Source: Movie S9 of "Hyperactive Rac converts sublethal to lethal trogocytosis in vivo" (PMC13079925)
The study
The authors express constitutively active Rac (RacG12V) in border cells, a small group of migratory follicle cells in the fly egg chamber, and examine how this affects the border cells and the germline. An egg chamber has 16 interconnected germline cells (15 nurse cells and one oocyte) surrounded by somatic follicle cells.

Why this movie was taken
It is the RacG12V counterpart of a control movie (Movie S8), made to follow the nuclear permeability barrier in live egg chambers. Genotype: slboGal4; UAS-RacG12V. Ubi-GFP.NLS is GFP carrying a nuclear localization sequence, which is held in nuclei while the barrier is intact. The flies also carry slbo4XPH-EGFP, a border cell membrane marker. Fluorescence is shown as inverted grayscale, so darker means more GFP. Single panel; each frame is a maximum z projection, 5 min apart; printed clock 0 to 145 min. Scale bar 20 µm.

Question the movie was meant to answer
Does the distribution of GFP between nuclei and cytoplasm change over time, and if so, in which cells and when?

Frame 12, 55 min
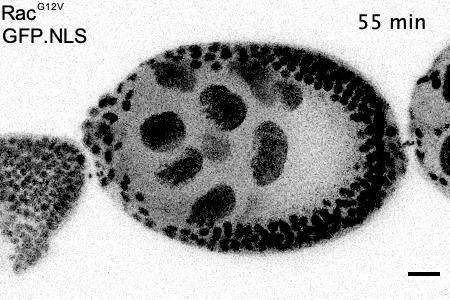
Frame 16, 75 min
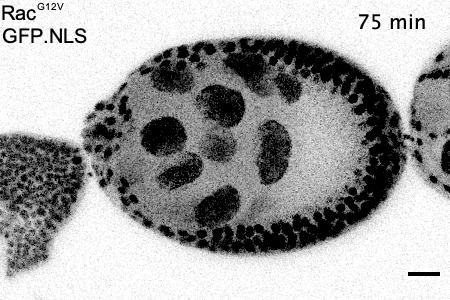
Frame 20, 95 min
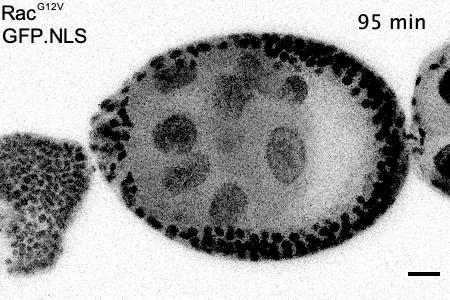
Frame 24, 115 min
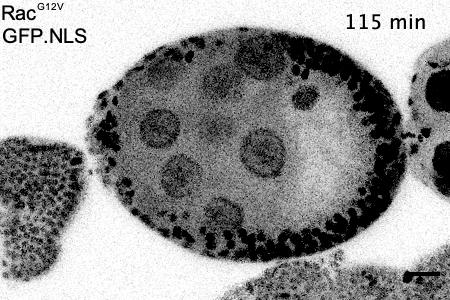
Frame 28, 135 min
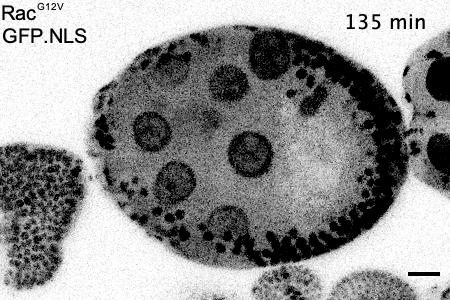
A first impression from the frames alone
The nurse-oocyte border loses its sharpness and a graded signal extends into the anterior ooplasm as the first nucleus fails. Frames: up to about 80 min the pale ooplasm ends quite sharply at the nurse cytoplasm. At 85-95 min the edge becomes a broad gradient displaced 10 µm or more posteriorly, while the adjacent nucleus empties. The faint darker line at the ventral-looking end of the border, visible at about 50-85 min, is also lost. Inference: nurse-oocyte membranes may be breached, so that released GFP enters the oocyte directly, and nuclear leakage could then be one part of a wider loss of germline membrane integrity. Bulging nurse cells or enhanced ring canal flow are alternatives.

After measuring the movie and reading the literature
Nurse–oocyte border moves but stays distinct
In one filmed dying fly egg chamber, the edge between nurse cells and egg cell shifted about 9 µm toward the egg as nurse cell nuclei began to leak, but it became more distinct rather than blurred, and there was no sign of the leaked protein entering the egg cell.

The first reader saw the nurse-oocyte boundary blur as the first nucleus failed and suggested that its membranes had opened. The decisive test, a germline membrane marker filmed together with GFP.NLS, does not exist among these movies, and only one RacG12V chamber carries the nuclear reporter. What follows is one event.

After registration, the edge moves toward the oocyte by about 9 µm between 75 and 90 min, while the adjacent nucleus loses GFP and rounds up. That part is right. The edge does not flatten. With nuclei masked, its slope rises from about 1.3-2.1 to 5-6 grey levels per µm by 90-105 min. In a separate bootstrap test the upper band steepens clearly; the lower band is unchanged at 90 min and modestly steeper at 100. The nurse side brightens from 106 to 122. The earlier impression of sharpness came mostly from a flattened nucleus against the border.

Several measurements limit this. The ooplasm dims at the same time, but this follows the follicle layer receding from the projection, so it does not itself exclude entry. The chamber rounds on the same schedule, so a changed optical section may explain both shift and sharpening. The late rise in ooplasm signal, which I first took as a sign of mixing, is strongest beside the follicle layer and weakest beside the nurse cells, so it is probably follicle signal.

Other death movies: in two of three the border outlasts chromatin condensation. The labelled membrane is continuous in S4 until late, and the yolk edge in S11 keeps its width. In the third, S13 under BAPTA, border contrast fades around condensation, with a focus change. That counts against my reading. The control GFP movie shows no such event by eye.

Why the edge moves is untested. Nurse cells bulging toward a lower-pressure oocyte fits healthy follicle mechanics.

One separate lead survives: in S4 the wall between the posterior nurse cells disappears about 40 min after condensation begins while anterior walls remain bright. The paper prints such a frame (Fig. 3B''') but reports no nurse cell rupture, judged with dextran from outside (Fig. S1). This is one movie, with focus and unmixing unexcluded.

Verdict: displacement real in one chamber; loss of sharpness not found; early breach not supported, about 10%.

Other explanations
(1) Breach at onset with GFP pouring in: predicts flatter edge and brighter anterior ooplasm; edge is steeper or unchanged, S4 membrane continuous. For it: S13 fading. About 10%.
(2) Tilted border or changed optical section: for, chamber height grows 210 to 234 px and the follicle edge moves 353 to 370 to 344 on the same schedule as the border shift and return. This could give both shift and sharpening. About 40% as main cause of movement.
(3) More ring-canal flow: no plume or local brightening at onset; slow flow untested. About 5%.
(4) Late mixing after 110 min: ooplasm brightens, but mostly from the follicle side, so this movie gives little support. About 20% in this chamber.
(5) Display scaling: empty corner constant near 6. Unlikely.

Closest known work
PMC13079925 (opened): same movie, reports nuclear leakage and no membrane rupture; says nothing of border position or contrast.
PMC7703951 (opened passages): in healthy stage 9 follicles nurse membranes bulge posteriorly and the oocyte front is concave from stage 8, implying lower oocyte pressure. Same: nurse cells can press into the oocyte. Differs: no dying chambers.
PMC8228772 (opened passages): review; in mid-oogenesis death the lamina degrades quickly, chromatin condenses, then all germline including membrane is engulfed. Same: nuclear failure before membrane removal. Differs: starvation, no border measurement.
PMC6613820, PMC11734916: search hits only.
Left as new: only a 9 µm border displacement in one chamber, with cause undetermined.

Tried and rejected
My own earlier lead that late ooplasm brightening in S9 means GFP entry: rejected after mapping the rise, which is greatest at the follicle side. Ooplasm dimming as proof of no entry: withdrawn, it tracks follicle recession. Per-band error-function fits: unstable before frame 17. Upper-band contour after frame 24 jumps to 302-316 because other nuclei enter; discarded. Anterior ooplasm box rise 66 to 106 (frames 16-19) is largely the nucleus and border moving into a fixed box. First background corner contaminated by a neighbour; replaced. S8 profile is crossed by nuclei and border cells, so S8 is a by-eye control. S4 ridge detector still reports 93-94% of rows after visible breakage, so the break rests on inspection.

